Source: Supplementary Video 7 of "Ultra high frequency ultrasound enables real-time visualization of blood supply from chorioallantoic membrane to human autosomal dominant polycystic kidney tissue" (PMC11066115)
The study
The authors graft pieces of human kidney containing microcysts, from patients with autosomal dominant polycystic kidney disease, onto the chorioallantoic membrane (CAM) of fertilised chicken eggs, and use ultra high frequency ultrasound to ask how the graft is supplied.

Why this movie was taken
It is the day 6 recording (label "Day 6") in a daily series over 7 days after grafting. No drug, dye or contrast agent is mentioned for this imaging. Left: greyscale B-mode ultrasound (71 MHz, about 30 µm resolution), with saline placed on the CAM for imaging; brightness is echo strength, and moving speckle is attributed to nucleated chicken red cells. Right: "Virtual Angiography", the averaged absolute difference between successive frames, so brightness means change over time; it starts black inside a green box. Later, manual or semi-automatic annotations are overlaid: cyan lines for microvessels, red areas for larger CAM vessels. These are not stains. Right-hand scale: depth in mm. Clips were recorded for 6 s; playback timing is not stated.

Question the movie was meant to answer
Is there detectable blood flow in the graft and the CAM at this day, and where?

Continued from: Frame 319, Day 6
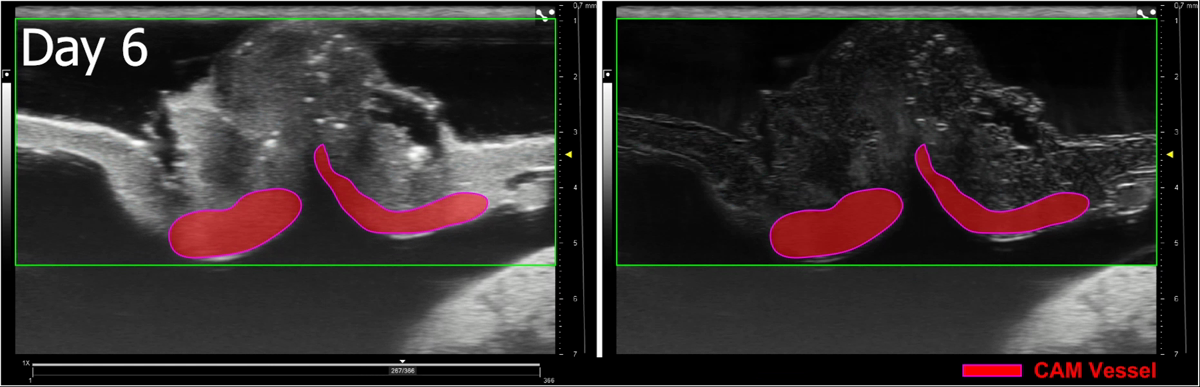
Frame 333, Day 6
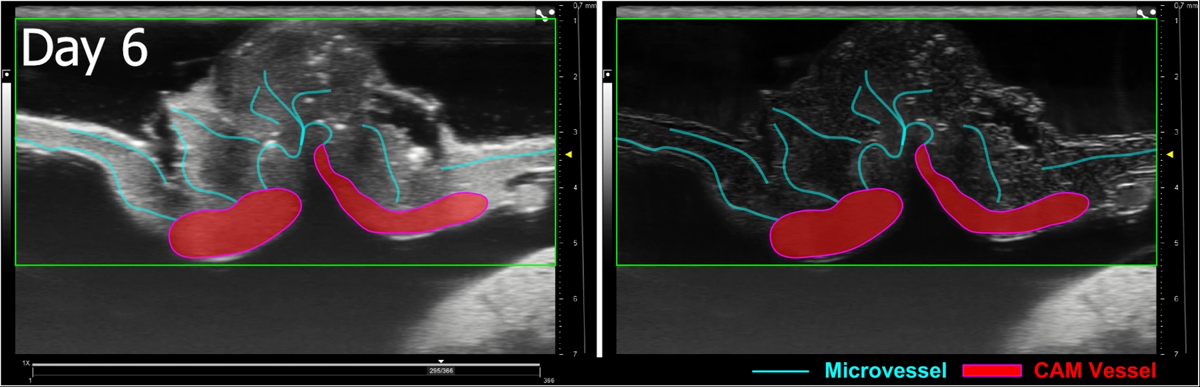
Chick blood flow shows no visible change over this further half second or so of replay: the graft, both CAM vessels and the large body below hold nearly still, and the map remains finished. The authors' microvessel traces return at the end along the same routes, so they add interpretation rather than new evidence.

The entry trace from the left vessel climbs through the soft, smooth patch above its inner shoulder, keeping this the most credible path for chick blood into the graft. Where it curves toward the hub, it passes a strong reflector with short, banded map signal. That reflector rocks by about 25 µm with each heartbeat, so its banding reports tissue motion, not blood. Beyond it, the trace runs on through the soft haze beside the cleft, so the link toward the hub does not rest on the reflector, although no continuous lumen joins the two.

The left lobe's upper trace ends close to this curve without joining it. That vessel could connect outside the imaged plane, but a continuous circuit through the lobe is not shown.

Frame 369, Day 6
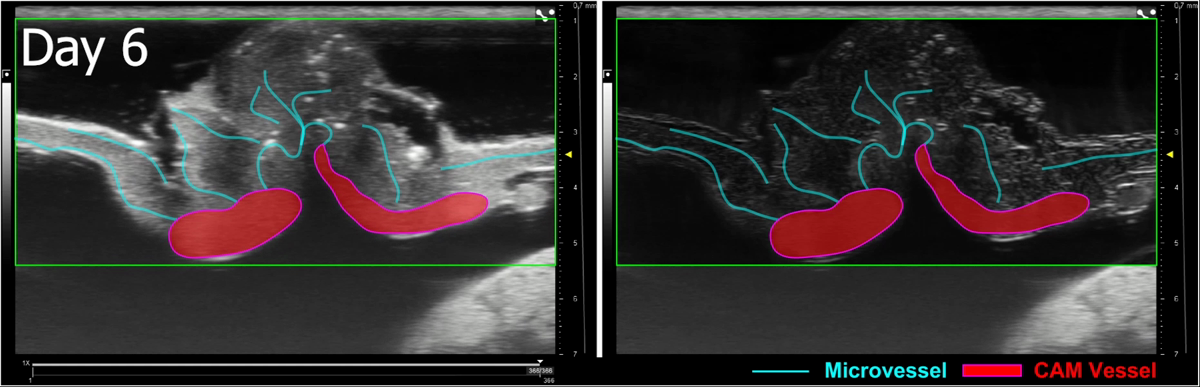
Chick blood flow shows no visible change as the replay reaches its last recorded frame, about 1.2 s on: the graft and CAM only rock slightly with the heartbeat, and the large body below stays settled over the finished map. The authors' microvessel traces vanish partway, then return along the same routes, repeating their interpretation without new evidence.

While the traces are off, the soft signal rises from above the left vessel's inner shoulder and continues as a fainter, broad haze on the cleft side of the strong reflector. Several small vessels probably make this haze: its speckle is partly replaced from beat to beat, whereas most of the graft's returns, although some of the haze is pulsatile tissue motion.

At day 6, flow in the two large CAM vessels is well supported and perfusion of the graft beside the cleft is likely. The finer branches, flow direction and chick or human origin of the vessel walls remain unresolved.

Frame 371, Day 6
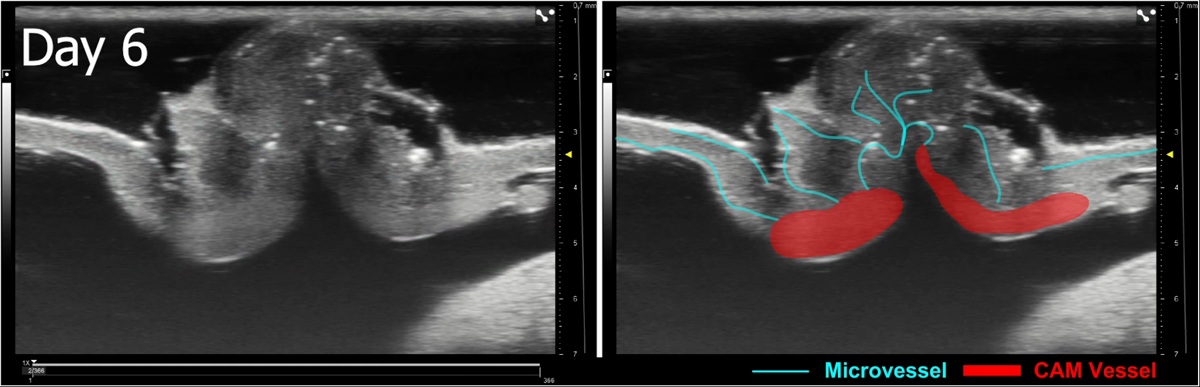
The chick circulation shows no visible new change here: the recording has restarted, the large body's return to its starting position is replay, and the annotations now lie over anatomy instead of the change map.

The uncovered greyscale view adds some support for blood in the left vessel. Its contents are finely and evenly echogenic, unlike the nearly echo-free fluid below, as nucleated red cells would make them, although solid tissue can also look like this. The loop between the right vessel's tip and the hub crosses the tissue roofing the cleft, so the proposed link has a physical bridge, though no lumen is visible.

In the left lobe, traces follow the echogenic tissue around an echo-poor core without crossing its centre. That core could be poorly perfused kidney, a cystic area or acoustic shadow. The two traces in the adjoining CAM run near its opposite surfaces, a plausible vessel layout, but echo texture alone cannot show that they carry blood.

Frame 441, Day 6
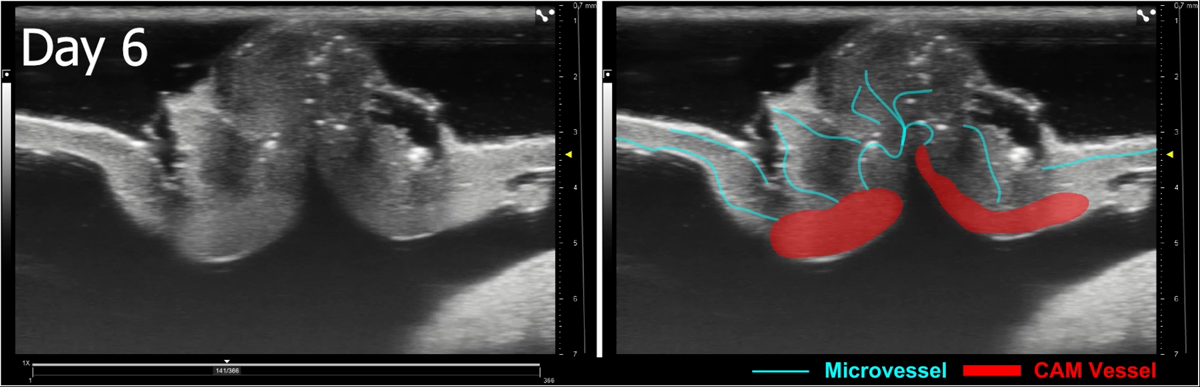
Chick blood flow shows no visible change over about 2.3 s of replayed recording: the graft and CAM rock by roughly 10 to 40 µm with each heartbeat, more on the right side, but do not drift beneath the fixed annotations. The large body below also stays nearly still until the end, when its echo texture smears as it starts to draw away from the graft. That is the onset of the embryo or yolk-sac movement already described.

The right vessel is less clear than the left in the plain greyscale. Its outlined course passes from the darker lobe into the brighter CAM without a visible wall or uniform lumen, so its case rests mainly on speckle change. That case is strong, because its speckle is renewed as fast as in the left vessel and never returns with the beat, unlike the tissue above it.

In the adjoining CAM, the rounded profile and overlying cleft remain together. The profile's rim moves with the pulse while the speckle in its core changes irregularly, so it is probably another chick vessel cut across, although the authors do not mark it.

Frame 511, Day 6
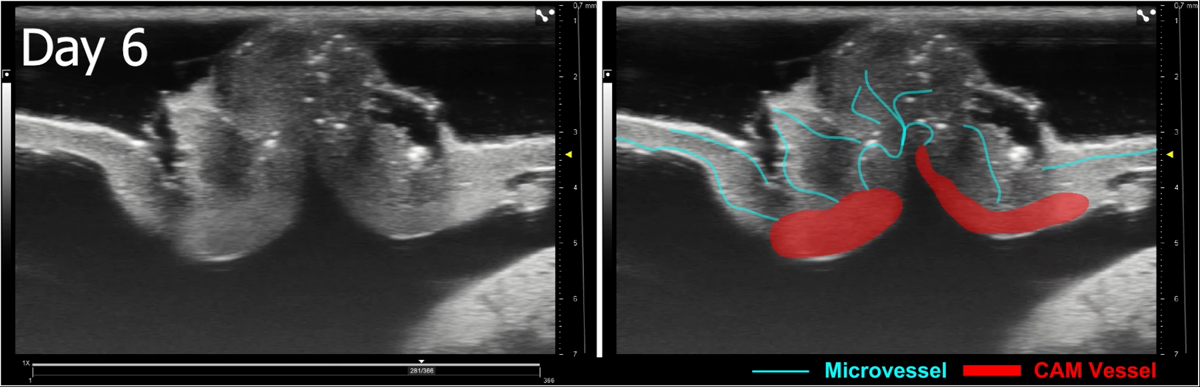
The chick embryo or yolk sac moves beneath the graft; blood flow shows no visible change. This is the replayed movement described earlier, and it has two phases. The large body first finishes drawing away from the graft, then swings back by roughly 0.1 mm and slightly past its earlier level, all within about a second, before nearly settling.

Its smooth interior gives way to branching dark clefts during the return, so the body probably rolls or slides through the imaging plane as well as moving within it. Spontaneous embryo movement or contraction of the amnion, both known in chick eggs, could drive this, but the driver is out of view.

The lobes, the outlined CAM vessels and the rounded profile in the adjoining CAM keep their positions across the intervening fluid, apart from rocking with the heartbeat. That further argues against this movement producing the broad vessel signals. The heartbeat, by contrast, does move the graft, and accounts for much of its coarse signal outside the zone beside the cleft.

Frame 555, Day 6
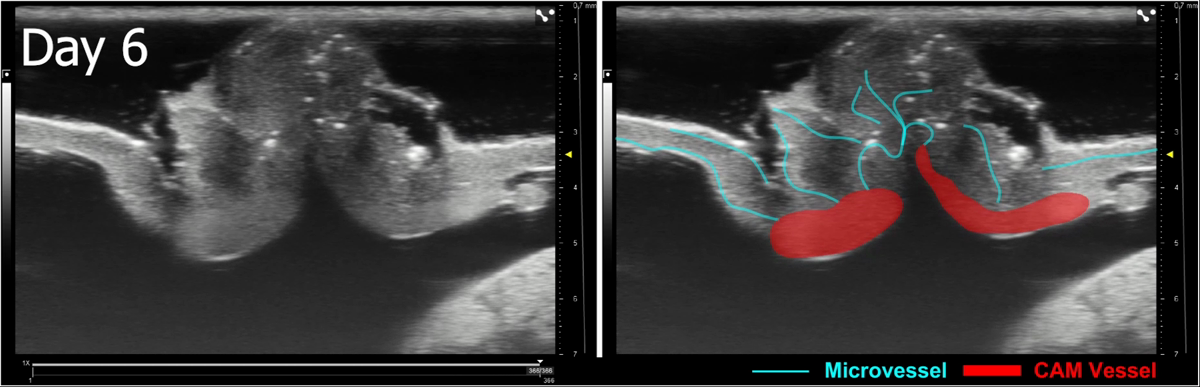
Blood flow shows no visible new change as the replay runs its last 1.4 s or so: the large body below stays settled while the graft and CAM rock slightly with the heartbeat. At the outer end of the outlined right vessel, where it meets the CAM, echoes wax and wane by about 2%. They do so throughout the recording and end within their usual range, so this is not a late event.

Part of that wavering follows the heart rate of about 3.5 beats per second. Nucleated red cells changing in density or orientation as blood surges could do this, but the lobe moves with the same rhythm, so wall motion could too. The stronger evidence for blood is that the fine speckle inside the vessel is replaced within about 70 ms and does not come back on the next beat. Flow direction cannot be read.

The traced microvessels show no such clear renewal, except in the soft zone they share beside the cleft, so flow inside the graft remains likely there but uncertain elsewhere.

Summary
A human polycystic kidney graft sits in the CAM and depends on chick blood where diffusion falls short. The recording lasts about 6 s and is then replayed. By about 0.25 s, speckle was already changing across the mass. By 2.5 s, the averaged map showed an even signal deep in the left lobe and a band beneath the right lobe. Both persisted to 6 s; their speckle was replaced within about 70 ms and never returned, as expected if nucleated chick red cells kept passing through wide lumens. Most graft and CAM tissue instead rocked by roughly 10 to 40 µm about 3.5 times a second. This rate, near 213 per minute, is within the range reported for chick embryos in later incubation [PMC6891743]. A softer signal beside the cleft combined both behaviours. Between roughly 2.1 and 3.6 s, a large body below, probably embryo or yolk sac, drew back about 0.1 mm, returned and rolled, while the graft did not follow.

The replays added the authors' outlines, not new physiology: two CAM vessels, and microvessels from both meeting in a hub near the cleft. The finished map did not change.

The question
The movie answers partly. Flow in the CAM is well supported: the finished map (displayed at counters 27 and 163) shows smooth, sharply bounded signal in both large vessels, and their speckle lacks the heartbeat's back-and-forth pattern. A small rounded profile in the CAM beyond the right vessel, unmarked by the authors, has a core that behaves the same way and is probably another chick vessel. Flow in the graft is likely beside the cleft, above the left vessel's inner shoulder, where diffuse signal rises toward the dome and echoes fluctuate irregularly about half as much again as equally bright graft tissue. The annotated frames (counters 295 and 366) place the microvessel hub there, but these tracings are interpretation. Flow through the lateral lobes and upper dome is uncertain, because signal there is mostly tissue motion in time with the heartbeat. Direction, speed and the human or chick origin of vessel walls are not shown.

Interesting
First, the left CAM vessel is about 1 mm deep and about 2.6 mm long in section. It could be a dilated vein, a blood lake or an oblique cut. I am fairly confident it holds moving blood, but not of its type. Doppler, three-dimensional scans and histology would tell.

Second, the highest tracing ends about 0.7 mm below the dome surface, and the left lobe keeps an echo-poor core. Either region could be poorly perfused; the core could instead be cystic or shadowed. Confidence is low. Injected lectin or microbubbles, a hypoxia marker and sections would test this.

Third, microvessels traced from both large vessels meet at one hub, so one vessel might feed the graft and the other drain it. This is speculative, because no continuous lumen or direction is seen. In earlier CAM cultures of human cystic kidney, chick red cells lay inside human CD31-positive vessels [PMC9330914], so a junction is plausible. Tracking injected microbubbles would show direction; staining with human- and chick-specific endothelial markers would show whether host vessels grew in or joined human ones.

